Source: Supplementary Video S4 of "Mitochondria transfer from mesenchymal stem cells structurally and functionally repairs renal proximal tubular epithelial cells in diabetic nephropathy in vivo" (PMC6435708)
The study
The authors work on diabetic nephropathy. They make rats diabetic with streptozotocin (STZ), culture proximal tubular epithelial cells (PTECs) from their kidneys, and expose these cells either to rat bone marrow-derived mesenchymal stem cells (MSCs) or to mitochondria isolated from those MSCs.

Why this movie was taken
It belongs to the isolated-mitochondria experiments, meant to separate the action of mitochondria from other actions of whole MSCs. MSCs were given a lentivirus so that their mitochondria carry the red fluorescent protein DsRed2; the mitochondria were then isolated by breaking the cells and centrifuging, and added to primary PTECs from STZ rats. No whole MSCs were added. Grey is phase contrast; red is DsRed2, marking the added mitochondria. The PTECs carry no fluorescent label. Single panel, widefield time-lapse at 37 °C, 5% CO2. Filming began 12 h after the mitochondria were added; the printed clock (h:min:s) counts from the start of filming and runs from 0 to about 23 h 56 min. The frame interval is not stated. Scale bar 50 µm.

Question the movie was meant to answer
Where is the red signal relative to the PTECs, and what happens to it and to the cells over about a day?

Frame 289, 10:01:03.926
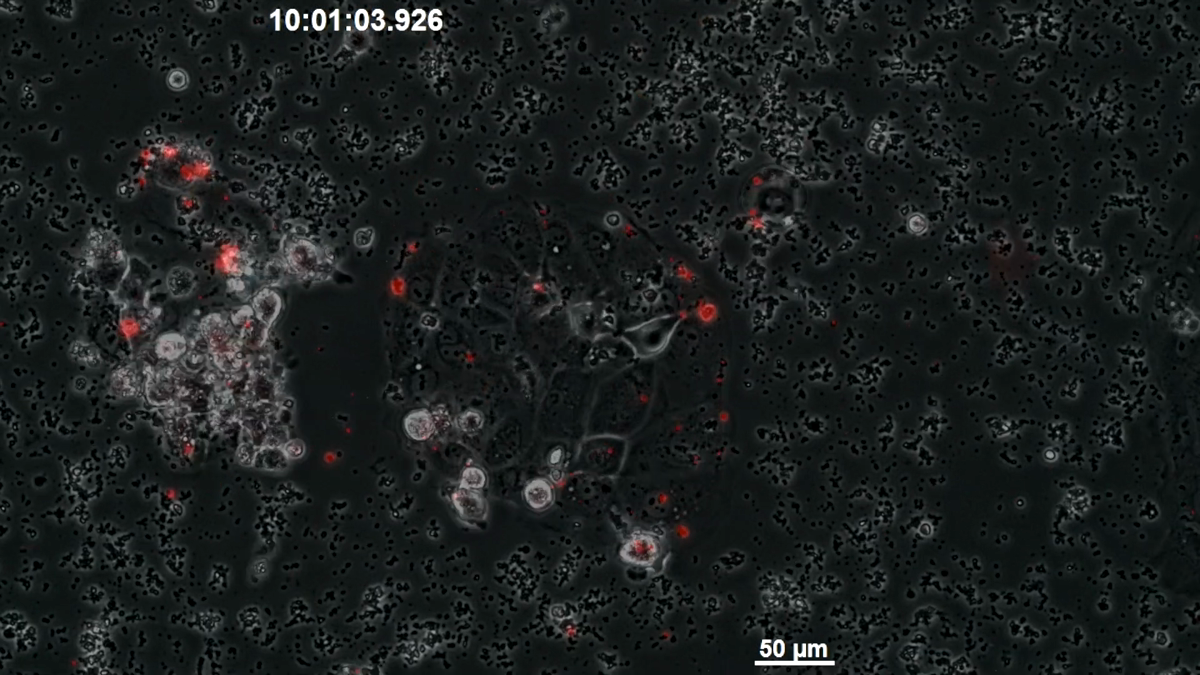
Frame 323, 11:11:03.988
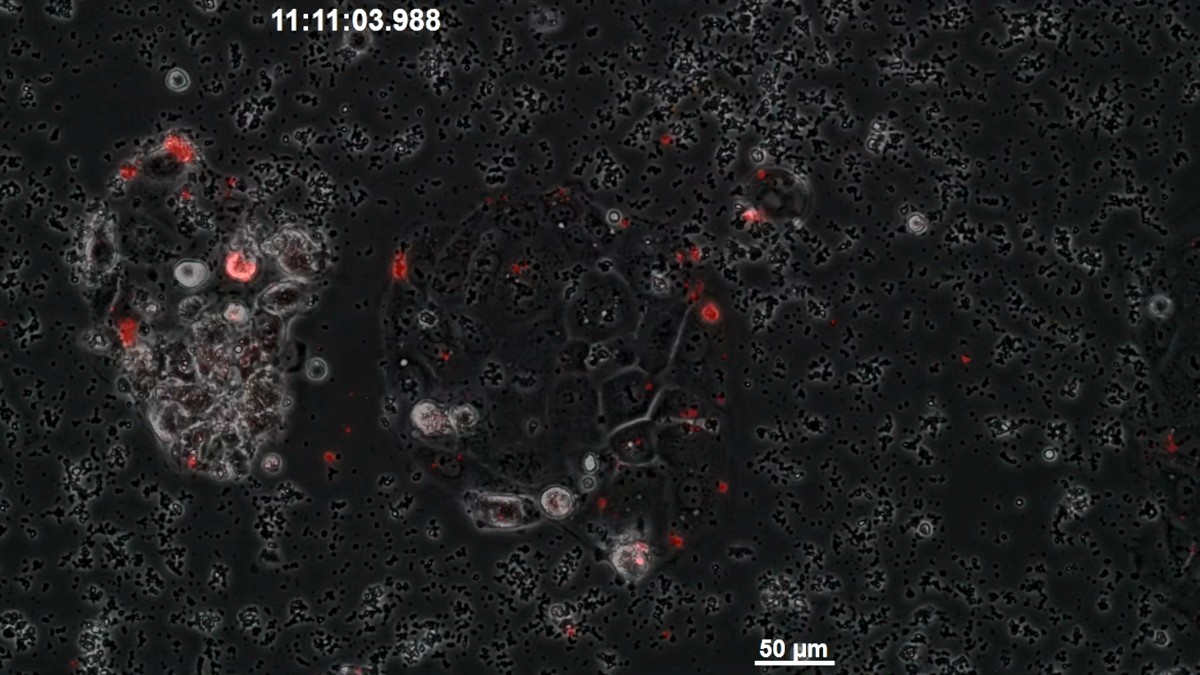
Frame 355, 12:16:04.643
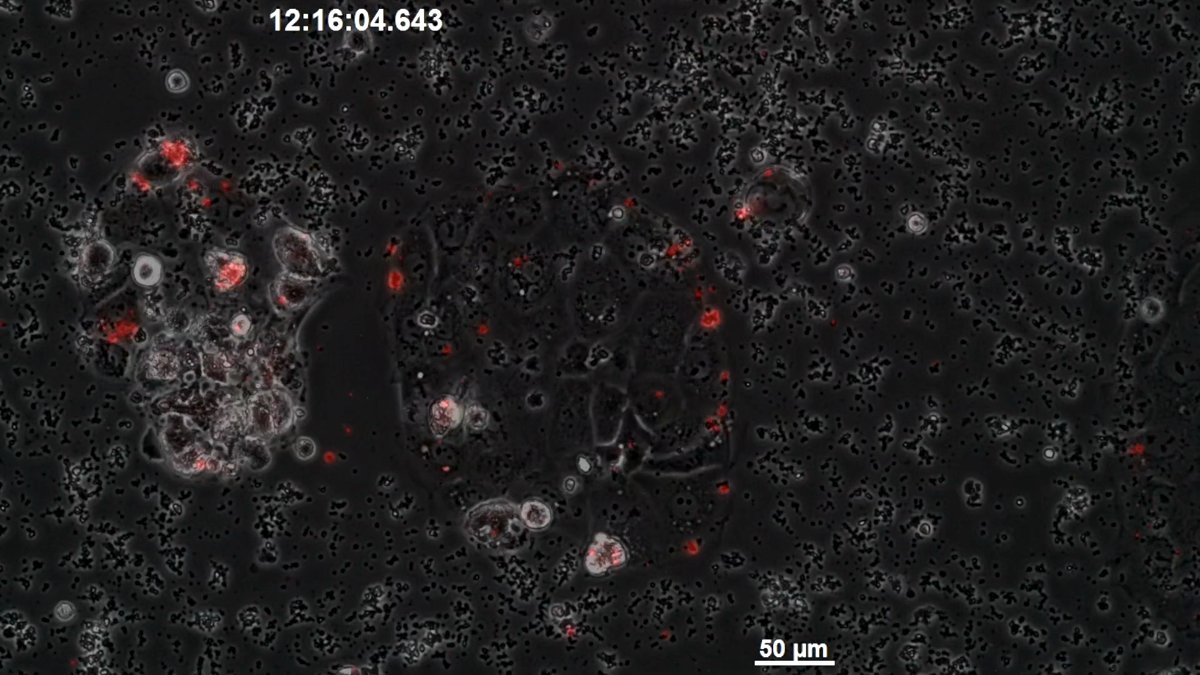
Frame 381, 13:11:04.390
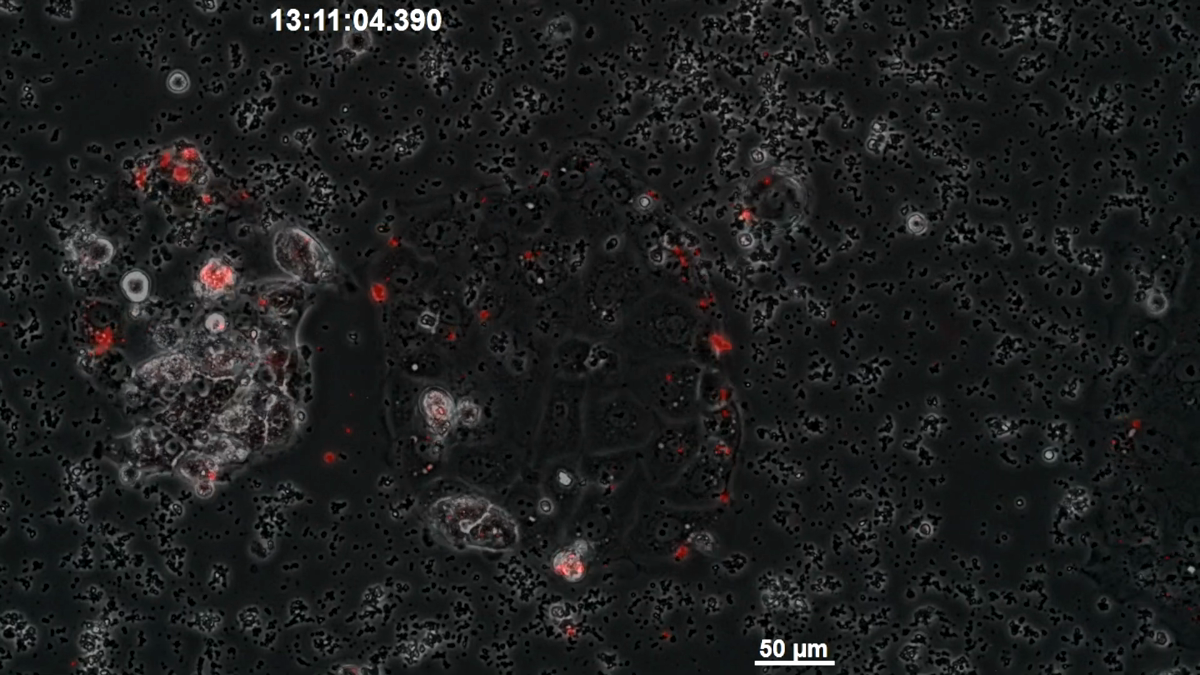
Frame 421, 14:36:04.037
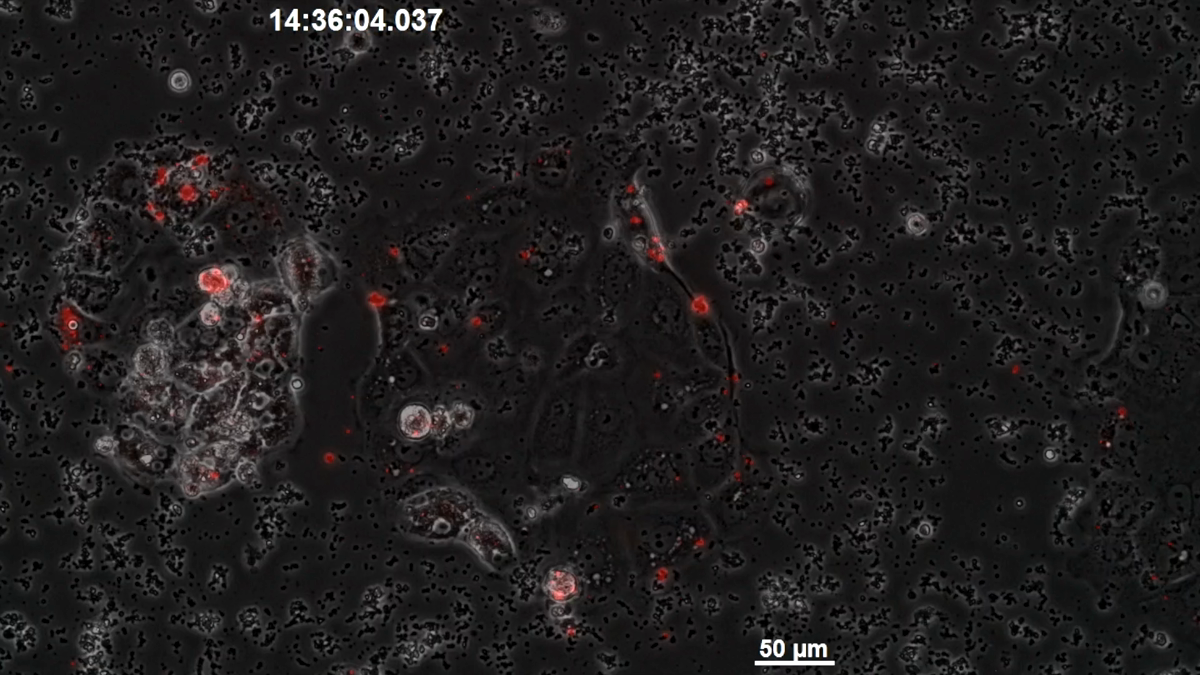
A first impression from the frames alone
The same kind of cargo has two fates: dispersed in a re-spreading cell, kept compact in a rounded body. Seen: clumps on the uppermost cell stay few and large while it is contracted (about 7-12 h), then subdivide into many small spots as it spreads (about 13-20 h). The large clump on the rounded body a few tens of micrometres away stays compact and bright to the end. Inference: cargo processing depends on host-cell state (live endosomal sorting and traction versus a dying body) rather than on spontaneous decay of the aggregate. The paired comparison shares medium and illumination.

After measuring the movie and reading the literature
Mitochondrial clumps separate in one flattening cell
On one kidney cell, clumps of added mitochondria came apart into many small spots after the cell flattened, while a clump on one nearby round body stayed a single mass; but four of the six clumps or clump groups followed on flat cells stayed in one or two large pieces, so cell shape alone does not decide the fate.

What could not be tested comes first. The movie has no marker for membranes, lysosomes or cell death, and no inhibitor. Whether clumps are inside cells, whether the round body is dying, and what pulls or divides the clumps are all open. The spreading rule was tested by counting, and the count went against it.

Seen: on the upper cell, red clumps come apart. The cell loses its domed shape at about 12.5-12.8 h and the largest red piece falls from 656 to 264 pixels at about 13.0-13.2 h. Spots then rise to 17-18 by about 20-22 h. The early split is found at three of four thresholds, and the late count depends on threshold (8 to 19). Red sum falls, so late arrivals are not the cause. But this cell had already caught about four separate clumps, and five pieces appear on flattening, so the first step is mostly stacked clumps moving apart. Later the spots surround more than one nucleus, so the region is not a single cell.

The single round body does keep one connected mass at all thresholds. It is a weak control: near 10 h its red grows about 1.7-fold and fills the body, and after that no wider dispersal could be seen.

Across six clumps or clump groups followed on flat or flattening cells, five in this movie and one in S3, only the upper cell gives clear, lasting break-up into many pieces. The lower-left cell splits briefly and re-gathers. The left-edge clump sheds small pieces but about 80-90% stays together, which corrects my first report. The right-edge clump stays one main piece for about 12 h, then becomes two. A small clump first on bare ground stays single there, and remains single after a flat cell covers it. The S3 rim clump stays mainly single for about three hours. These six were chosen by eye.

So the described contrast is partly real but rests on one pair. The ground clump argues, from one case, against spontaneous decay. Host shape does not predict the outcome. My preferred account (45%, inferred) is stacked clumps separated by flattening and then divided and shared by local handling; geometry alone (30%) is a close rival.

The paper says only that the red stays in the cytoplasm for at least 24 h. Figs 2 and 3 and Supplementary Figs S2 and S3 show no clump history. The nearest paper opened, PMC4190914, already shows engulfment and redistribution of isolated mitochondria. What remains new is one sequence in one host.

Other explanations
1. First reader's rule (live spreading host sorts cargo, dying body does not): about 15%. For: the top cell, order of events, the lower-left cell in part. Against: 4 of 6 on flat cells stay in one or two large pieces; n = 1 round body, which gained and rearranged red; its death is unproven.
2. Geometry only (stacked clumps revealed by flattening; round body too small to show dispersal): about 30%. For: about four clumps before and five just after. Against: counts later reach 8-19 depending on threshold, although the cell is already flat.
3. New arrivals: under 5% for the late rise (summed red falls); they do contribute at 2-12 h and probably to the body's gain near 10 h.
4. Spontaneous decay or imaging artefact: about 5%. Against: the ground clump stays intact in the same frames. For: only one small ground clump was tested, and dimming changes counts at high threshold.

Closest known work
PMC4190914 (opened), nearest: Kitani 2014; isolated DsRed2 mitochondria are engulfed within 1-2 h and then gather near the nucleus; macropinocytosis is involved. Same: attachment, engulfment and redistribution of isolated mitochondria. Left as new: only that in one host, clumps separated after the cell flattened; not found in the passages read.
PMC13655360 (opened): review; donor condition and recipient state jointly shape fate after entry. Same general idea; no clump tracking or spreading in the passages read.
PMC5727261 (not opened): transit of extracellular mitochondria in heart cells.
PMC9813420 (not opened; abstract opening): phagolysosomes end in tubulovesicular breakdown.

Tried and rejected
Spreading as a sufficient cause: rejected, 4 of 6 clumps on flat cells stay in one or two large pieces. Round body as an unchanged control: rejected. Late new arrivals: rejected. My own earlier claims that the left-edge clump broke apart and that edge clumps as a group divide abruptly: withdrawn, most of the left-edge clump stays together. Cell division sharing the cargo at 441-499: no clear mitotic figure seen. Body values after about frame 640 in a check are tracking loss and unused. Ground-clump values after frame 571 may follow other spots and are unused.

